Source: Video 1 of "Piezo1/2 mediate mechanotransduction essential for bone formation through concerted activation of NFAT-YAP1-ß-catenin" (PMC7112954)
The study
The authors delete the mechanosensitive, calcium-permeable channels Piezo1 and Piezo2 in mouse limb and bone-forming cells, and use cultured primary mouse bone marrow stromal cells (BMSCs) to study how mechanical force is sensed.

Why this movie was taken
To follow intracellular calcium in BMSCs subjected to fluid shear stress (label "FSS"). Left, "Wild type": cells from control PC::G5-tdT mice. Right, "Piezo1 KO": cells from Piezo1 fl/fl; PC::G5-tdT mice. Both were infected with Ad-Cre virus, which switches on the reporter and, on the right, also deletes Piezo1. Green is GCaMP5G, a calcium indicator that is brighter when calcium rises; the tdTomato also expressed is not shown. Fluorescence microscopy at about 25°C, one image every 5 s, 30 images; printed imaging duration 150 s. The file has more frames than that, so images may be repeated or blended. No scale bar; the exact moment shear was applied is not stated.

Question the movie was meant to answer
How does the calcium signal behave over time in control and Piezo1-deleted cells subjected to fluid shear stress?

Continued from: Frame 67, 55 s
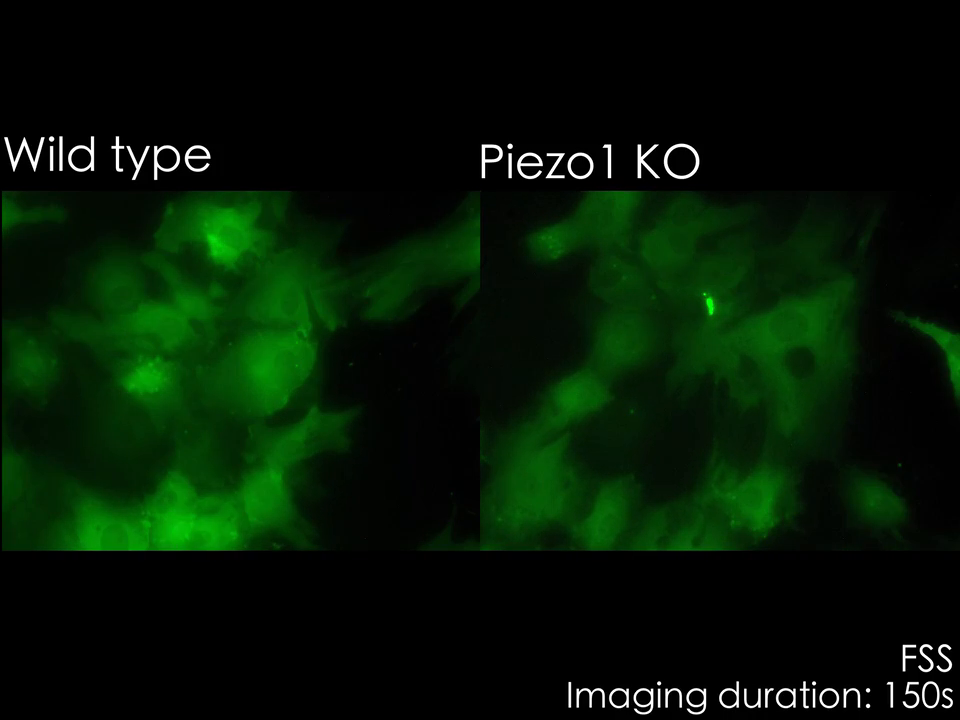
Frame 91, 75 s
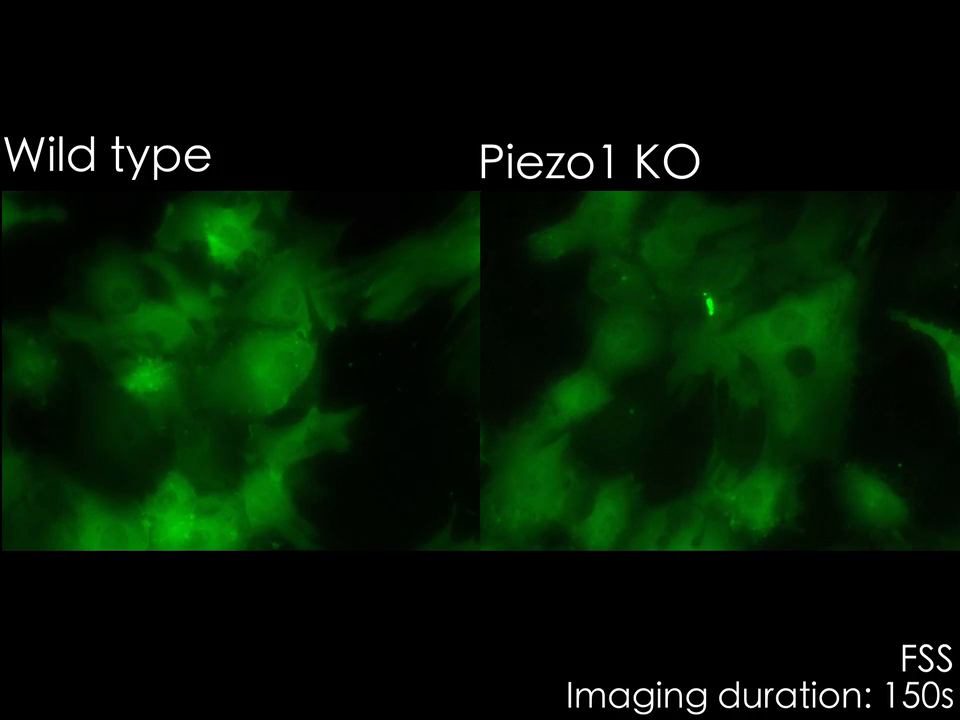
A few control cells make a small second calcium transient: at 60 s the cell beside the compact one brightens by nearly a fifth, and the upper cell, the broad cell above the centre and the compact cell gain less. All but the compact cell fade back over the next 15 s, until they are close to their starting levels by 75 s. The rise is confined to this central group while the lower cluster and the left-hand cells hold or dim, so it is not a field-wide light change. A shared weak stimulus, ATP from a neighbour or gap-junction coupling could produce it, with store release or entry through Piezo1 or another channel as the source; a local focus change is less likely but possible. The images show no order of spread, because the cells rise within one 5 s step.

Piezo1-deleted cells show no matching group rise. The isolated cell at the lower edge regains brightness and better definition, but the far edge of that field lifts with it, and granules in a cell at the upper edge fade, so focus or light explains these as easily as calcium. One small event in one field cannot be assigned to Piezo1.

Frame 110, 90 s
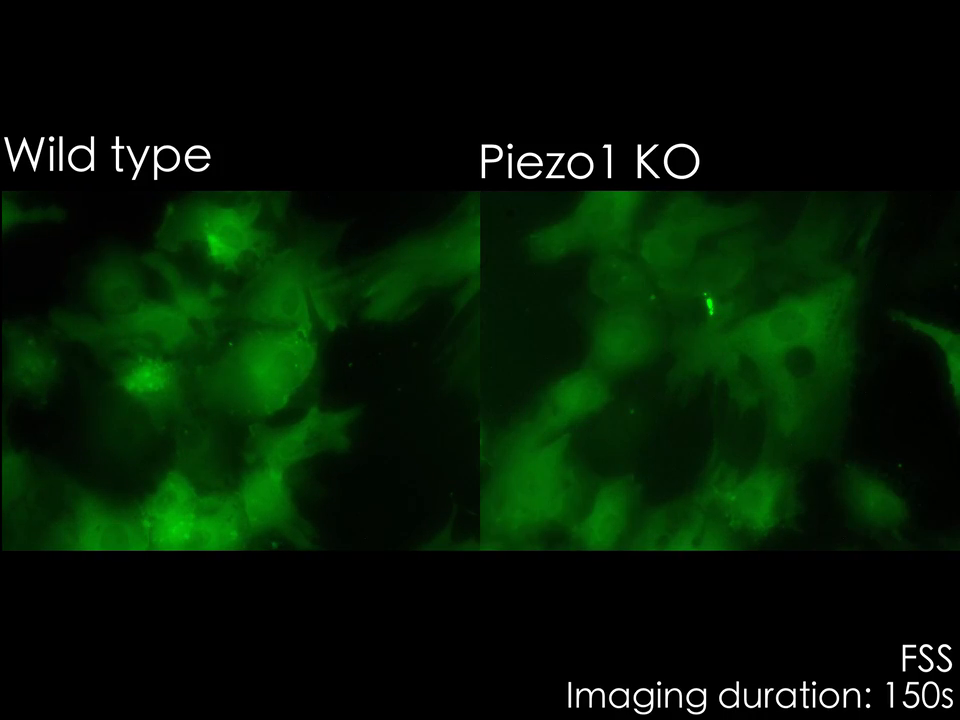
Neither genotype mounts a new calcium response here; both stay near the balance between calcium leak and removal that they had reached by 75 s. Among control cells, GCaMP5G is almost unchanged in the upper cell, the broad cells and the lower cluster. The blebbed compact cell keeps its signal, with its surface granules slightly less distinct, so it shows no clear second pulse.

Piezo1-deleted cells hold steady until the last moment, when those on the side nearest the control panel seem to brighten while the isolated cell and the granular cell at the lower edge dim. The cell-free background beside the brighter cells lifts with them, so this probably reflects uneven background light or image processing rather than calcium entry. The continued quiet fits adaptation to flow, or flow that has ended, and does not show whether Piezo1 is still open in control cells.

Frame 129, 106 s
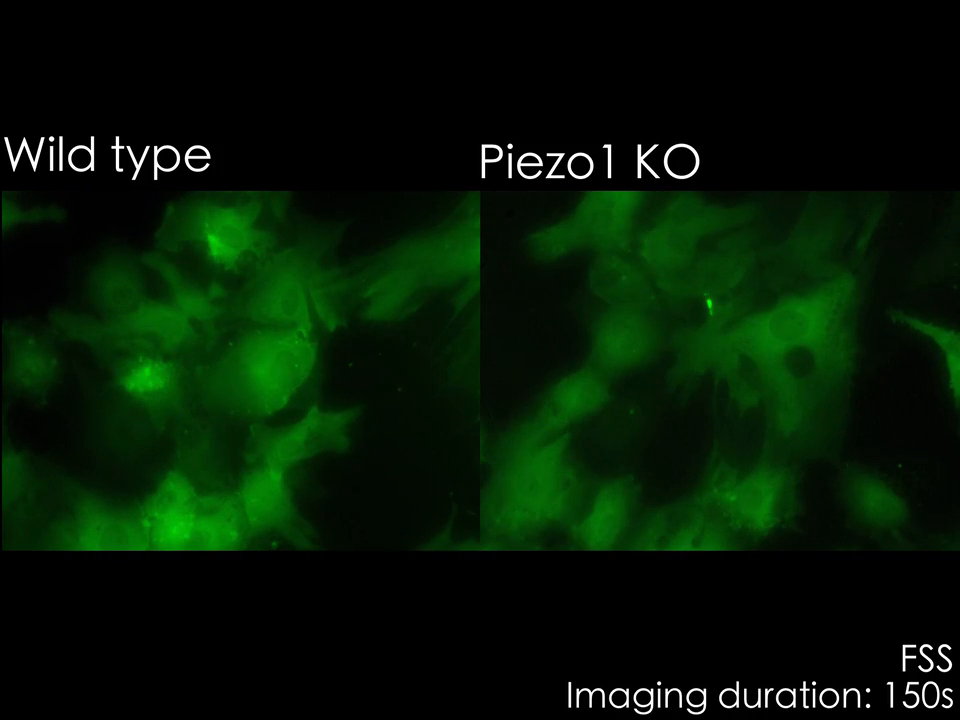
Both genotypes remain near calcium balance, with no second response to shear in this interval. The Piezo1-deleted cells nearest the control panel lose much of their brightening of 90 s by about 95 s and most of it by 105 s, and the cell-free background beside them darkens in step. This supports the earlier reading of an imaging change rather than a brief calcium pulse. Beside the bright debris, however, a small gap opens between knockout cells: the strip there darkens by about a quarter while the large spread cell next to it holds its signal, so a cell margin is probably thinning or pulling back. The debris shrinks at the same place, and its loss therefore says little about illumination.

Control cells change little: the upper cell's brightest patch shrinks slightly, while the blebbed compact cell, the broad cell near the centre and the lower cluster nearly hold their GCaMP5G signal. Leak and any remaining entry are probably matched by pumps and exchangers. The compact cell's lasting brightness fits high indicator content or thickness, since it is again at its starting level, though sustained calcium is still possible. Piezo1 could be closed, inactivated or weakly active in these controls; a steady signal cannot tell these apart.

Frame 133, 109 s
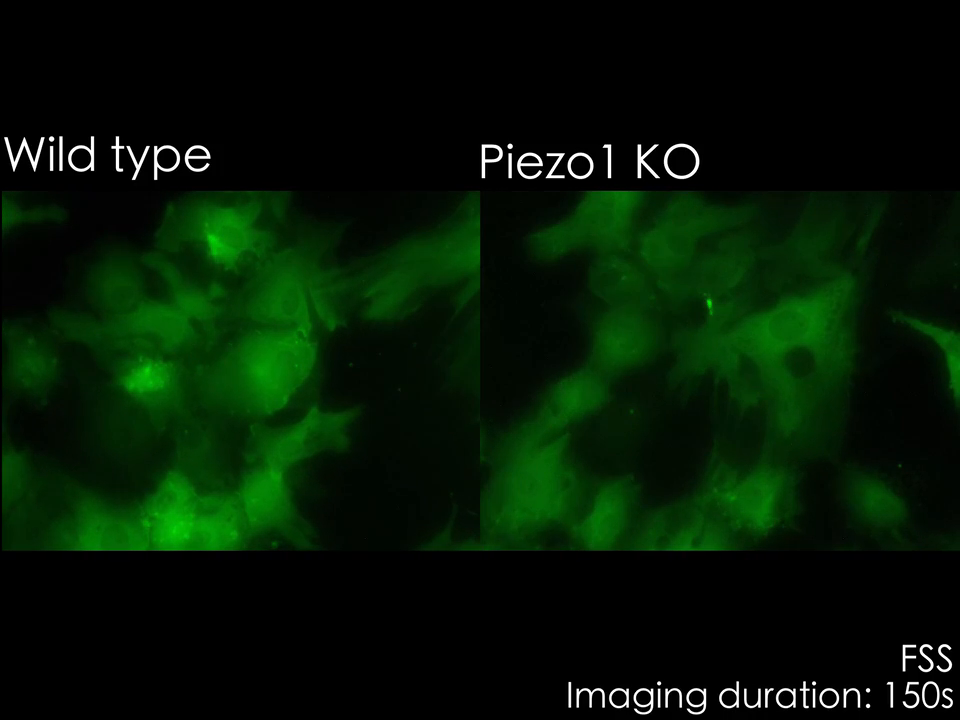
Control and Piezo1-deleted cells show no new calcium event across this single 5 s imaging step. In controls, the upper cell, the blebbed compact cell, the broad cell near the centre and the lower cluster keep nearly the same GCaMP5G signal and outlines, so leak and any remaining entry still appear matched by removal. The cells on one side of the field look slightly brighter and the elongated cell on the other slightly dimmer, as uneven light would make them.

The Piezo1-deleted cells look marginally dimmer, by a few percent, and the cell-free ground dims with them, so this loss probably reflects light rather than cells pumping out more calcium. The gap beside the bright debris has widened a little as the debris shrinks, which fits a cell margin slowly withdrawing. The continued quiet supports a shared response confined mainly to the first half-minute or so, with controls recovering later. It does not tell us whether Piezo1 has inactivated or the flow has stopped.

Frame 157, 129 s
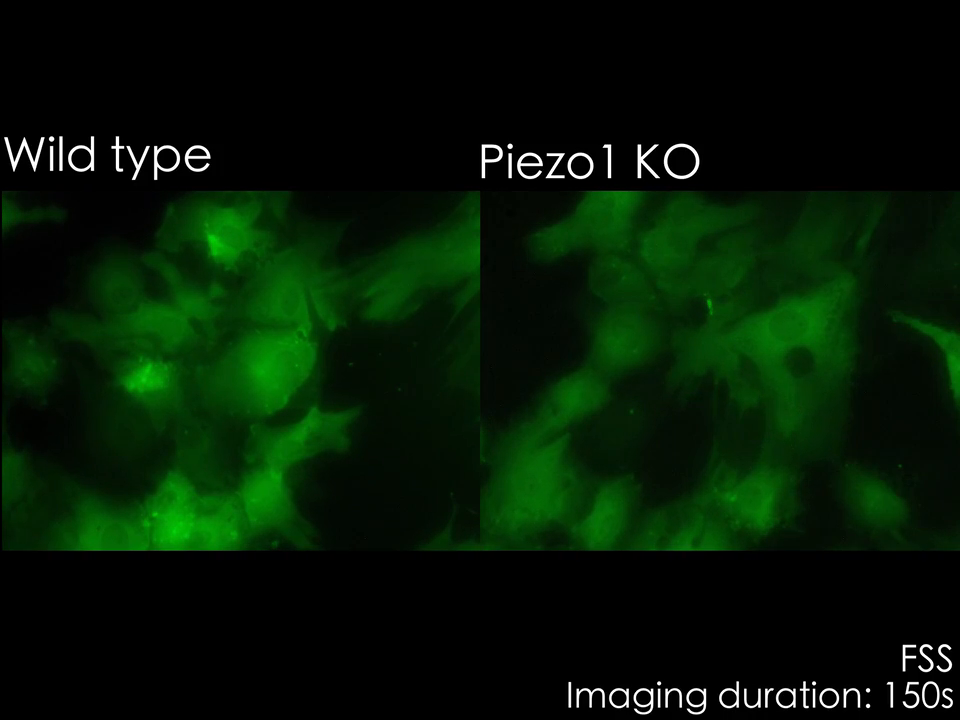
Both genotypes remain close to calcium balance over these 20 s, and no cell starts an abrupt new transient. In controls, GCaMP5G is nearly unchanged in the upper cell, the blebbed compact cell and the lower cluster. The angular cell above the cluster brightens by about 15% and the cell beside it and the broad cell near the centre by about 5%, while surface specks on the broad cell soften. A slow calcium gain is possible, but the cell-free ground on that side lifts slightly too, so light, focus or shape may explain part of it. No signal spreads between neighbours.

Piezo1-deleted cells hold steady, most within a few percent, with the small lifts lying toward the far edge where the background also rises. The debris keeps shrinking at the margin of its dark gap, apart from the cells' calcium. In both groups, leak and any remaining entry are probably matched by pumps and exchangers. Continuing flow with adapted channels, or flow that has ended, would look the same. Genotypes therefore differ here mainly in the earlier recovery, not in late activity.

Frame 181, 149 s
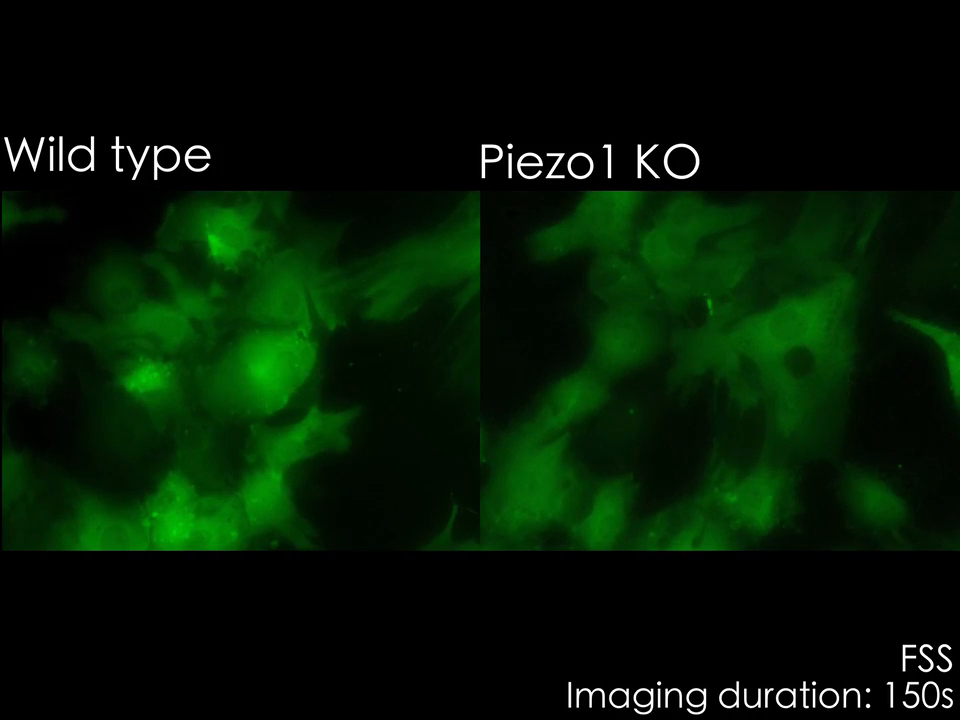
Most cells of both genotypes end the movie near calcium balance, but a few sites rise a little. The broad control cell near the centre gains about 15% in GCaMP5G signal gradually, most in its thick middle, and in the last acquired image a thin control process at the lower edge brightens abruptly. The upper and compact cells barely change and the elongated edge cell holds, so a field-wide light change is unlikely. These cells are probably admitting or releasing a little calcium again, and a thin process needs few ions to brighten. Focus or movement remains possible, and nothing spreads between the sites.

Among Piezo1-deleted cells, a group at the upper edge also gains, by just under a tenth, while others dim marginally, so small late rises are not confined to controls. A knockout cell margin at the lower edge draws back, widening the cell-free space beside it. Overall, both genotypes responded early with similar relative rises and the knockout's shared transient ended sooner, which fits Piezo1 helping to prolong the signal, with other routes able to start it. Saturated peaks in the brightest cells and the few cells prevent a firm estimate of Piezo1's share.

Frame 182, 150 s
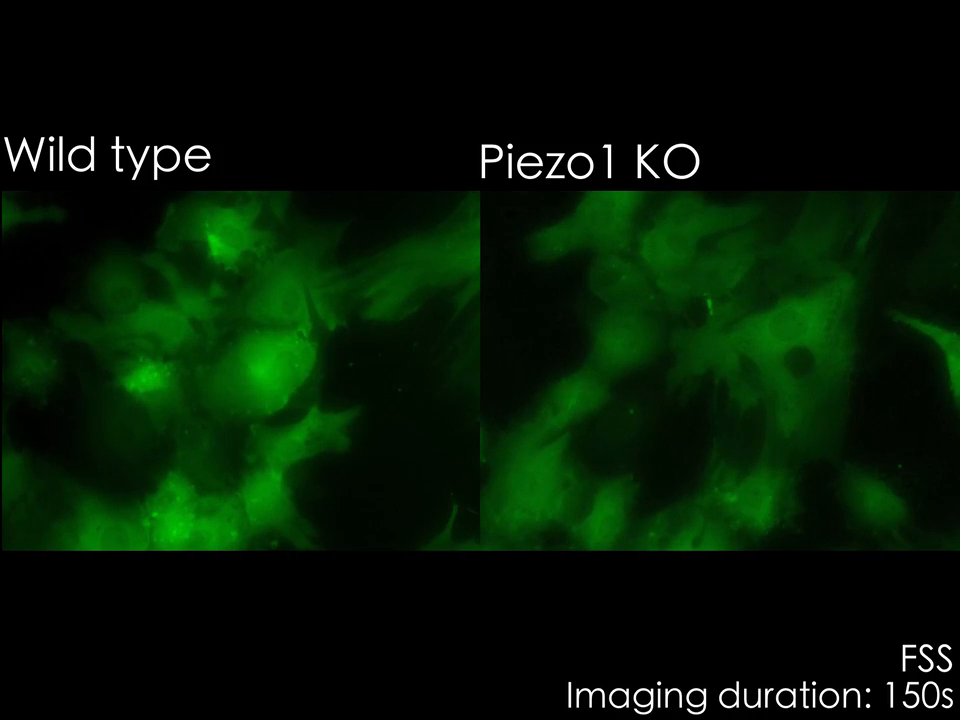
The cells' calcium cannot be followed any further, because this frame shows the last acquired image again. The broad control cell near the centre and the thin process at the lower edge therefore keep their GCaMP5G gains by repetition, as do the large spread Piezo1-deleted cell and its neighbours their even signal.

The late rise of the broad cell built up over several images and is probably real, as calcium or as a shape change. That of the thin process rests on one image. The movie ends with most cells near balance between calcium leak and removal, and with the earlier end of the knockout's shared transient as the main difference. Whether the control rises would grow, and whether they need Piezo1, is left open.

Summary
Bone marrow stromal cells keep cytosolic calcium low by balancing channel entry and store release against pumps and exchangers. Shear can tip this balance by opening Piezo1 and, probably, other calcium routes. After a single baseline image, GCaMP5G rose by 5 s in most control and Piezo1-deleted cells, nearly together and by similar factors; within the elongated control cell the rise then moved inward by 10 s. Most knockout cells had lost two-thirds or more of their gain by 15 s, when controls still held about two-thirds or more. Controls cleared calcium more slowly, mostly by 30–50 s, with pumps and exchangers probably outpacing waning entry. The shared response did not recur, but single cells stirred again in both genotypes: some knockout cells from 15 s, with a granular one peaking again at 35 s, the central control group briefly at 60 s, and the broad control cell up to 150 s. Many knockout cells end a third or more above their starting brightness, through a lasting calcium rise, focus or uneven light, whereas several controls return to theirs. From about 105 s a gap opens between knockout cells, as if a margin were withdrawing.

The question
Calcium rises transiently in both genotypes, peaking at 5 s among images taken every 5 s. The control signal lasts longer. In cells that never saturated, controls kept over 80% of their gain at 10 s and about two-thirds at 15 s, against roughly 10–30% and 0–30% in knockout cells that responded strongly; controls neared their starting level by about 50 s. Bleaching is an unlikely cause of the control decline, because in the paper's Yoda1 movie control cells keep most of their signal for 150 s. The movie answers the question partly. It fits Piezo1 prolonging the response, but not clearly enlarging it: controls look brighter because they started brighter, and relative rises in the knockout are about as large. Saturated peaks, changing background light, one small field per genotype and unstated flow timing leave Piezo1's share open. Unsaturated, background-corrected traces from many cells would be needed.

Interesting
1. Piezo1-deleted cells respond by 5 s about as strongly, relative to baseline, as controls. Piezo2, TRPV4, ATP receptors or residual Piezo1 could admit or release calcium. Other bone-lineage cells disagree on this: Piezo1 knockdown blunted the flow response in MLO-Y4 osteocytes (PMC6779475), whereas in MC3T3-E1 osteoblasts the response needed TRPV4 and survived Piezo1 knockdown (PMC6801562). The rise is fairly certain; its route is unknown. Test by confirming deletion in each cell, then removing external calcium, adding apyrase, blocking TRPV4, or deleting Piezo2 too.

2. Cells brighten again while neighbours dim or hold, in both genotypes. The granular knockout cell nearly regains its first peak in its granule-rich end at 35 s and falls by 55 s; central control cells rise for one step at 60 s. Renewed entry, store release or ATP from neighbours could do this without Piezo1, or granules could move through focus. Confidence is high for brightening, moderate to low for calcium. Test with the co-expressed tdTomato as a ratio reference, faster imaging, and store or gap-junction blockers.

3. The compact control cell shows granules from about 15–20 s and keeps them while its signal falls below its starting level, then returns. These could be blebs or vesicles already present but hidden by saturation. ATP makes osteoblasts bleb (PMC4544565), and shear-released ATP might do so here. Confidence is low. Test with a membrane dye, a viability dye, apyrase and a ROCK or myosin inhibitor, with and without flow.

